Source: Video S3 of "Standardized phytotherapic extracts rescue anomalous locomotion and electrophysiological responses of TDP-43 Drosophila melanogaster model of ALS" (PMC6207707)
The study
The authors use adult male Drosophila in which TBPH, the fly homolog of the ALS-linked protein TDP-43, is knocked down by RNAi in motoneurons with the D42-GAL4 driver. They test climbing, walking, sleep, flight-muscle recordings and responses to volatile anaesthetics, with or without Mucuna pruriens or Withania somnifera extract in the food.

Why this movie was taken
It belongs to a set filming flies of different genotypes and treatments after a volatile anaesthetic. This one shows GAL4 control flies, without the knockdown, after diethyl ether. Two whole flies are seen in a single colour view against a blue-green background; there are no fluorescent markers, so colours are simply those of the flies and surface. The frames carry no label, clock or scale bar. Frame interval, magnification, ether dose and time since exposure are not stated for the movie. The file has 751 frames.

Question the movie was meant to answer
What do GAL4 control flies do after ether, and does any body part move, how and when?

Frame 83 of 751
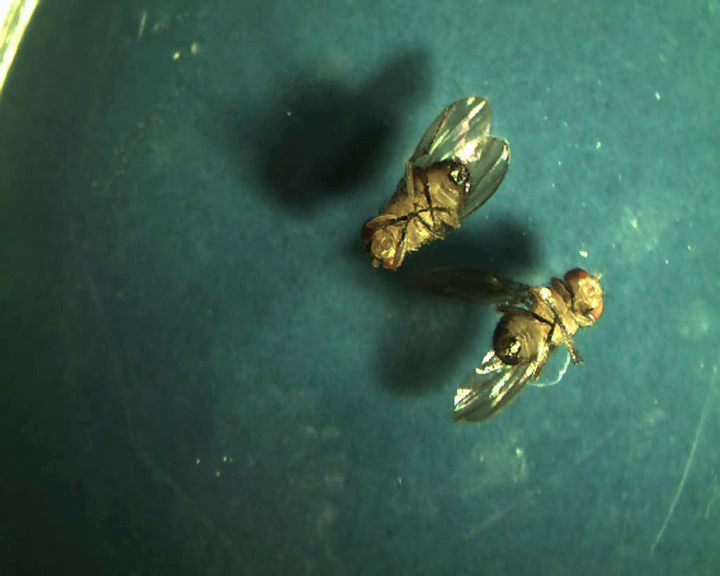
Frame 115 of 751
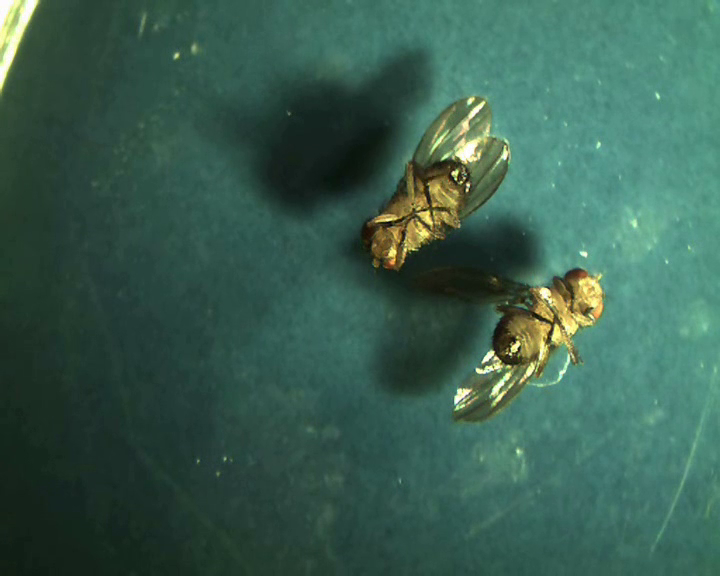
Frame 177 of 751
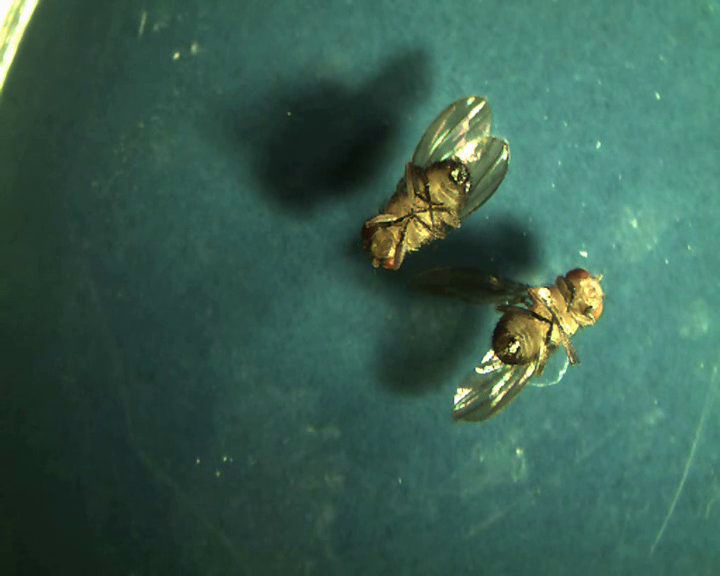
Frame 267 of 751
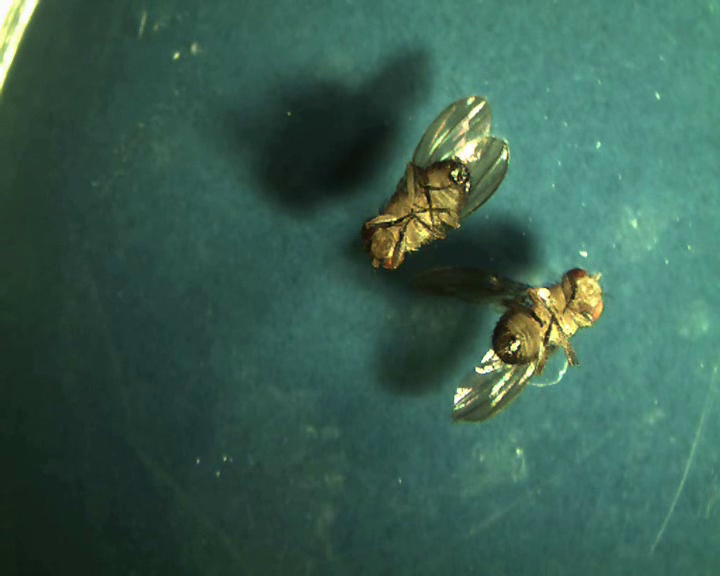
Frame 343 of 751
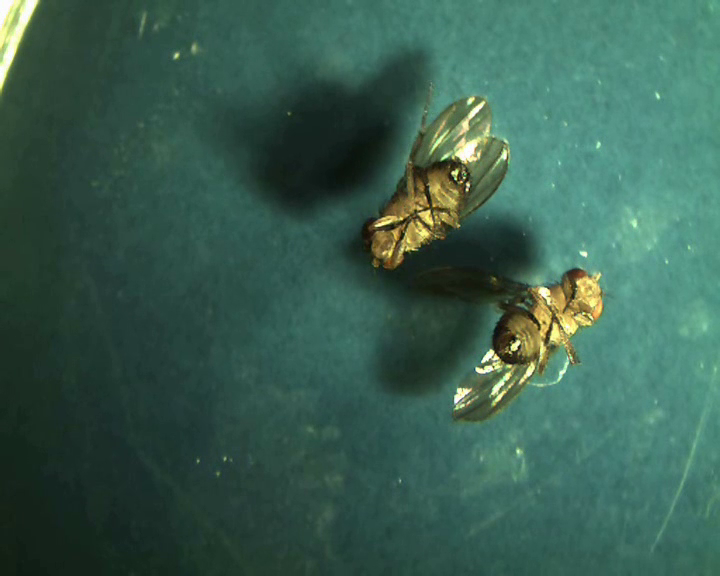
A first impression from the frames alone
One hind leg folds through a very large angle, holds, then reopens past its starting posture under ether. Seen: the outer leg leaves the near wing, crosses the abdominal tip by about 115, lies in an X with the crossed legs by about 129-151, stays folded to about 258, swings back by 267-279, and points clear of the wing by 343-365. Femur, abdomen and wings stay put. Established: slow tibial flexor motoneurons of the fly leg fire at rest and set low-force posture. Inference: a fold, hold and reversal with overshoot is hard to get from one-way loss of tone, so flexor and extensor drive may alternate slowly in an anaesthetised control fly. This is the largest movement in a movie whose flies the authors describe as showing no particular movement.

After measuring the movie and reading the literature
Etherised control fly slowly folds, reopens one leg
In one of two control flies lying under ether, said by the authors to show no particular movement, one hind leg once folded almost shut at the knee, held still, then opened again further than where it began; what drove it was not tested.

The tests that would settle the cause (leg muscle or motoneuron recording under ether, dead or silenced flies in the same pose) cannot be run on these files. What follows is a confirmed movement, n = 1 event in 1 of 2 control flies, with an inferred cause.

After ether a fly normally lies limp, and this GAL4 movie is offered as the quiet counterpart of shaking TBPH-knockdown flies. It is not still. In the upper fly one hind leg makes a large, slow knee movement, a single continuous path on an angle-time map. The tibia drifts from about 64 to 45 degrees over frames 1-81, folds through 90 degrees between 91 and 125, and stays near -68 with an SD of 0.33 over 151-251. It is leaving by 261, reaches 70 at 343, 90 at 393 and 109 at the end. Femur, abdomen and wings shift by no more than about 0.3 pixel. The overshoot is only 6 degrees at 343 and becomes clear later.

Simple loss of tone would not fold, hold and reverse. Gravity and air flow are unlikely with body and wings still. Head, forelegs and the second fly's legs also shift, though leg and head speeds are uncorrelated (-0.03). Slow tibial flexor motoneurons fire at rest in unanaesthetised flies. On the other side, flight-muscle spikes in GAL4 flies are abolished right after ether before recovering.

Alternating flexor and extensor drive goes beyond the images. A silenced fly leg is a spring, and a denervated locust tibia cycles with one motoneuron plus passive return. A rise and fall of flexor tone is enough, and the starting posture was not rest. Tarsal snagging and direct ether action on muscle remain open.

One of five other movies has a likely parallel: in S6, an extract-treated knockdown fly, a hind tibia is extended, drawn in, extended and folded, seen by eye and with some body shift. S1, S2, S4 and S5 gave no match; S5 was examined only whole-frame.

The paper reports no leg kinematics. It calls S3 free of particular movement, and Fig. 4 plots flight muscle only. Its contrast with shaking is not overturned; 'no particular movement' is too strong for this fly. My searches found no description of this slow cycle, but they cover only open titles and abstracts, and leg movement in lightly anaesthetised flies is unsurprising. A real, modest finding.

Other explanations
1. One-way loss of tone: predicts monotonic approach to one angle; contradicted by the reversal. About 3%. 2. Gravity or body roll: femur, wings and body move under about 0.3 px and passive torque exceeds gravity. About 2%. 3. Air or vapour stream: predicts wing movement and flutter; wings still, hold SD 0.33 deg; not directly tested. About 3%. 4. Tarsus snagging on wing, genitalia or crossed legs, then releasing: could prolong the hold or shape the reversal; no sudden release seen, and the first fold still needs a driver. About 6% alone. 5. Haemolymph pressure or direct ether action on muscle: one leg alone folding argues against a general pressure change, but neither is tested, and the head and foreleg turns leave room for it. About 6%. 6. Femur axial rotation seen in projection: near-aligned to near-folded over a fixed femur needs knee flexion, but rotation may add to the last, beyond-straight part. 7. Video artefact or duplicate frames: excluded by the continuous track.

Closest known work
Nearest opened: PMC7347388 (passages): fast, intermediate and slow tibial flexor motoneurons in Drosophila; slow ones fire at rest and control postural force. Same joint; differs in front leg, restrained, no ether. PMC12324252 (opened, passages): passive torques in motoneuron-silenced fly legs; supplies elastic return, no spontaneous cycle and no anaesthetic. PMC3739007 (opened, passages): denervated locust tibia makes extension-flexion cycles with one motoneuron plus passive return, so two-sided drive is not required; different insect. Not opened, search openings only: PMC3385613 (xenon, Shaker flies), PMC5799260 (isoflurane and sevoflurane in flies), PMC4361850 (fly anoxic coma recovery). Left as new: only the description of one slow single-knee fold-hold-reopen in an etherised control fly; the mechanism is not shown.

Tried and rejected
Drift, body roll and splice explanations. Dynamic-programming angle tracker rejected for frames 267-311 because it locked onto a neighbouring leg; replaced by windows set from the kymograph, so the windows bound the answer while the kymograph is unconstrained. Coupling of leg to head: angle versus head PC1 r = -0.93 (circular-shift 99th percentile of |r| 0.85), but step-like signals inflate this; speed correlation is -0.03 at zero lag and the best lag is about 140 file frames, so coordination of leg and head is not supported. Not run: angle tracking of S6 and of the lower fly. No deg per second is given because the frame interval is unstated.

